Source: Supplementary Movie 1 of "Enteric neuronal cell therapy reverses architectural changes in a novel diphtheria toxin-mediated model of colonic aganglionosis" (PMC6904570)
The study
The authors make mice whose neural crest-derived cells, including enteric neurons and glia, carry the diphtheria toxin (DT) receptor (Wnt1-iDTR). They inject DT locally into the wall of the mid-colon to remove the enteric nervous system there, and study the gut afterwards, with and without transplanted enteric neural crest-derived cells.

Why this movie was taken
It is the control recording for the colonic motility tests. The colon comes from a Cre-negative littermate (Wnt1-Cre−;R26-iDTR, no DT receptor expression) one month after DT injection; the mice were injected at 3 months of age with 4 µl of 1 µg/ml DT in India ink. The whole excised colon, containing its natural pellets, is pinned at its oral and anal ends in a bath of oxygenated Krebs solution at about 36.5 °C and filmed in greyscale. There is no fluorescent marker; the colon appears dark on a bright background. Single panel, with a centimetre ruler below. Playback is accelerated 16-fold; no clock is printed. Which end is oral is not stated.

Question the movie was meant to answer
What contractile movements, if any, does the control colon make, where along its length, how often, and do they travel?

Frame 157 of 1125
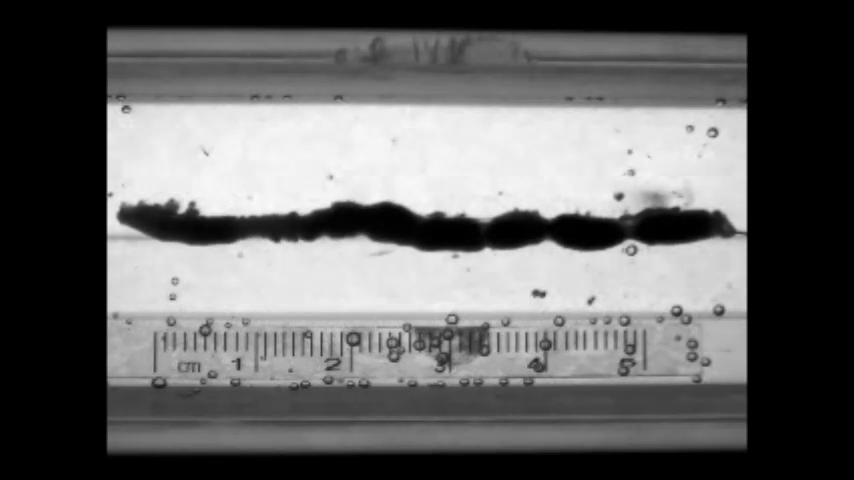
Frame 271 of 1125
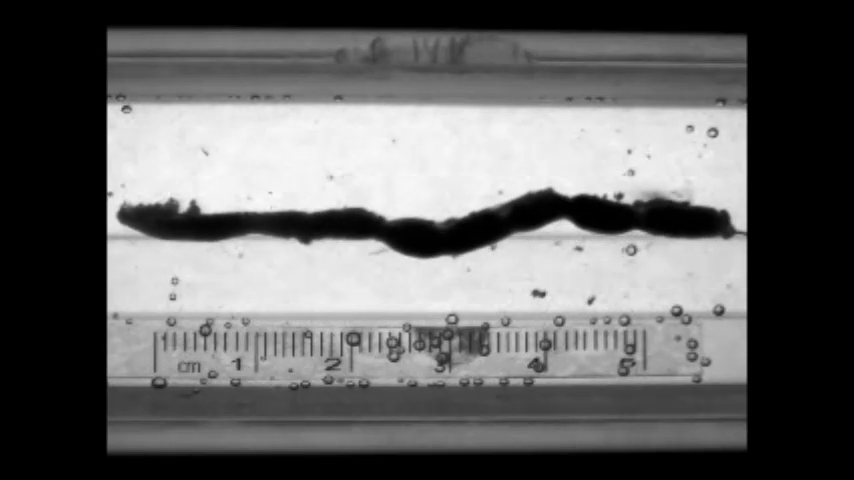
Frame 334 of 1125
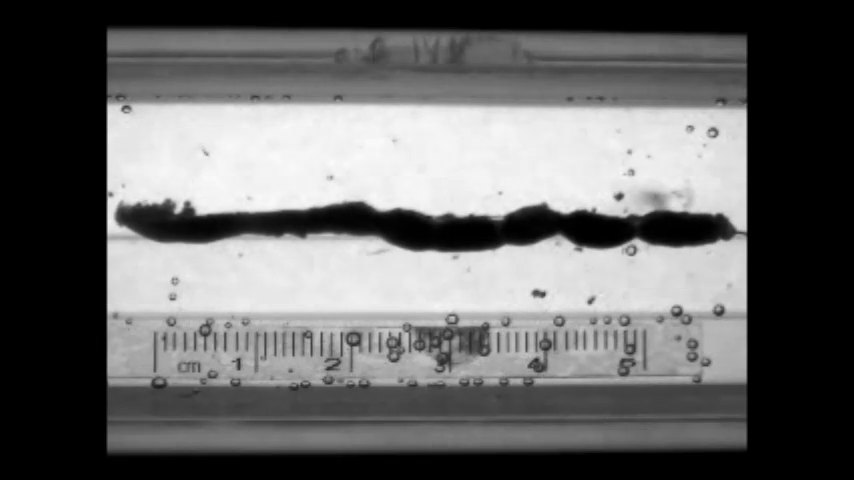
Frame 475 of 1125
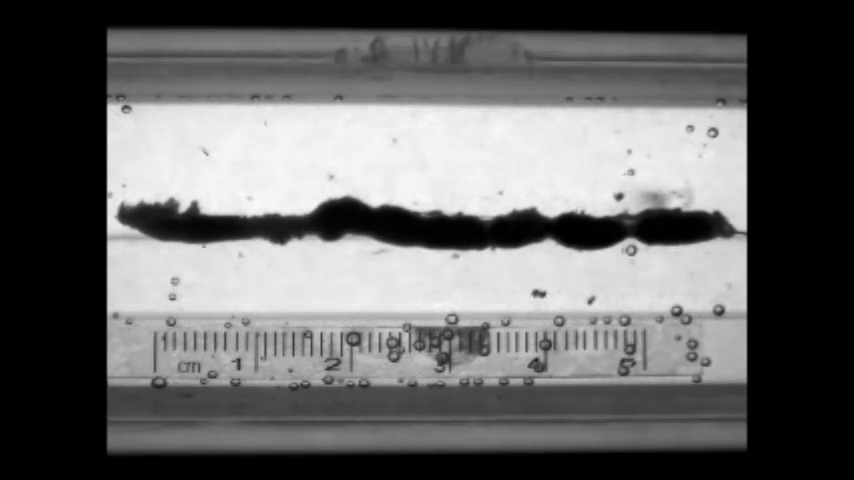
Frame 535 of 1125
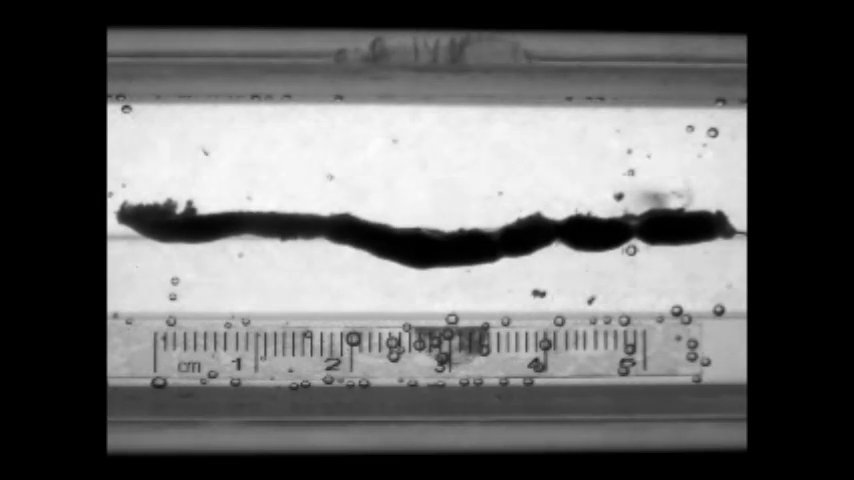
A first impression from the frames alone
Back-and-forth shuttling may hide a slow forward ratchet. The notes stress that pellets slip back after each push. Against fixed specks in the bath, however, the most retracted position of the joint near 4 cm seems to change between cycles. It is about the same in frames 157–225 and 449–475, roughly 1 mm further toward the 5 cm end in 738–745, and slightly further again in 994–997. The pale patch likewise sits further along at 994–997 than at 745, and further at 856 than at 578. So each backward slip may be smaller than the push before it, giving perhaps 1–2 mm of net transport over the later cycles without expulsion. These distances are estimated by eye from contact sheets. A ratchet would make the contractions mildly propulsive instead of merely shuffling.

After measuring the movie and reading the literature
Pellets keep small gains as gut wall recoils
In one control mouse colon, faecal pellets seem to be pushed forward and to slip back, but landmarks on the gut wall show that most of the "slip" is the wall returning, and after two of four contractions the pellets clearly kept a gain, about 1 to 2.4 mm in all.

What counts against a ratchet comes first. The control colon makes five left-to-right contractions in about 30 minutes, and four intervals between rests can be compared. Relative to the wall the pellets clearly gain in two of the four; the first two are hardly distinguishable from changes inside quiet stretches. In the second movie, from a Wnt1-iDTR colon, one of six intervals shows a gain and five show none. Advance on every contraction is therefore not supported.

The pixel observation itself is right. The joint near 4 cm returns to about the same place for three windows, then 1.1 mm and a further 0.7 mm less far back. The ruler does not move, there is no splice, and correction for bending keeps the effect.

Small tufts on the upper edge, which I take to be fixed to the wall, return to their start or slightly oral of it. Against three of them the joint near 4 cm gains 1.6 to 2.4 mm in total and the next joint 1.0 to 1.8 mm, depending on the tuft. Both edges of the last pellet move anally and the empty anal tip fills. Drift of the end or wall stretch does not account for this.

Two parts of the first reading need correction. The pale patch is the gap between pellets, not tissue. And most of the backward movement is wall return: in four of four returns the joint near 4 cm and the tuft beside it moved back by the same distance within 2 px. At the next joint this holds in three of four. The wall near the anal pin moves less, so relative to that more distant tuft the joint does move back, and some true slip there is not excluded.

In the second movie a pellet returns to its old bath position after one strong contraction, yet has advanced 1.5 mm against its wall tuft and keeps most of it. The last pellet jumps over 5 mm and stays.

What makes the wall return, and what holds the gain, were not tested. The paper's motility figure plots only contraction frequency, length and velocity. Contractions passing over seemingly fixed natural pellets are known (PMC4021129), and so is stepwise pellet movement (PMC7040375). What remains is modest: in two colons, following the wall reveals retained advance that the bath frame partly or wholly hides. Wall markers with a free anal end would test it.

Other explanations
1. Pinned-end drift or wall stretch. Against: tufts do not advance; spacing is constant in four windows and +4 px in the fifth; the end moved 0.3 mm. The +4 px adds to the W545 figure, which is why the total is given as a range. 5%.

2. Bending or rotation. Against: arc-length correction keeps the advance, and straight phases are compared. Rotation could shift an oblique gap; not directly tested. 7%.

3. Pellets only compact or the gap changes shape. Partly true: J45-J34 shrinks from about 84 to 79 px. It does not explain both edges of the last pellet moving. Contributory 60%, sole cause 10%.

4. Later troughs read before the wall has returned. Against: the tufts have returned in those windows. 5%.

5. A few single steps, not a ratchet. This fits the counts best (2 of 4 and 1 of 6 intervals) and is what I adopt: 75%. Two consecutive gains in one colon cannot separate a slow ratchet from two separate steps.

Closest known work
Nearest: PMC4021129 (passages opened). Same preparation (whole mouse colon, natural pellets, one pin at each end, video). Says most CMMCs propagated over fixed pellets without substantial aboral movement of any pellet; 5 of 24 colons expelled all pellets in 30 min, 3 none. Same: many contractions, little visible transport. Differs: no wall landmarks in the passages read.

PMC7040375 (passages opened): a CMC moves an inserted pellet a short distance and continues without it; a single CMC rarely expels it; a short retrograde pellet movement is linked to relaxation before the ring contraction. Same: stepwise transport and backward movement. Differs: artificial pellets, not measured against the wall.

PMC5900429 (passages opened): wall "shunting" in diameter maps, correctable by displacement maps. Same: the wall moves in the camera frame. Differs: not applied to pellet slip in the passages read.

PMC4802304, PMC8355373, PMC9837477 (passages opened): pellet propulsion; nothing on wall return found there. Costa 2021 on mouse colon feces formation, cited in PMC8355373, was not found by search and not read; it may already describe this.

Left as new: only the separation of pellet motion into wall return and retained advance, in two colons.

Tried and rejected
My own earlier claim that J34 gains in every cycle: withdrawn, since the first two gains (1.9 and 2.8 px v W545) are not clearly above changes inside quiet stretches (up to 2.7 px). Wall tuft W590: tracker jumps, dropped. Patch centroid before interval 4: too faint (510 px in window 3 conflicts with the kymograph). First tuft tracker in Movie 2 jumped, giving -15.5 to +5 px, and was replaced; window 440-500 still noisy (SD 8 px), so 470-515 was used. First last-pellet detector caught the tissue end at 722 and was replaced. Frames 1100-1125 not used: colon bent. Silhouette areas: no clean transport measure.

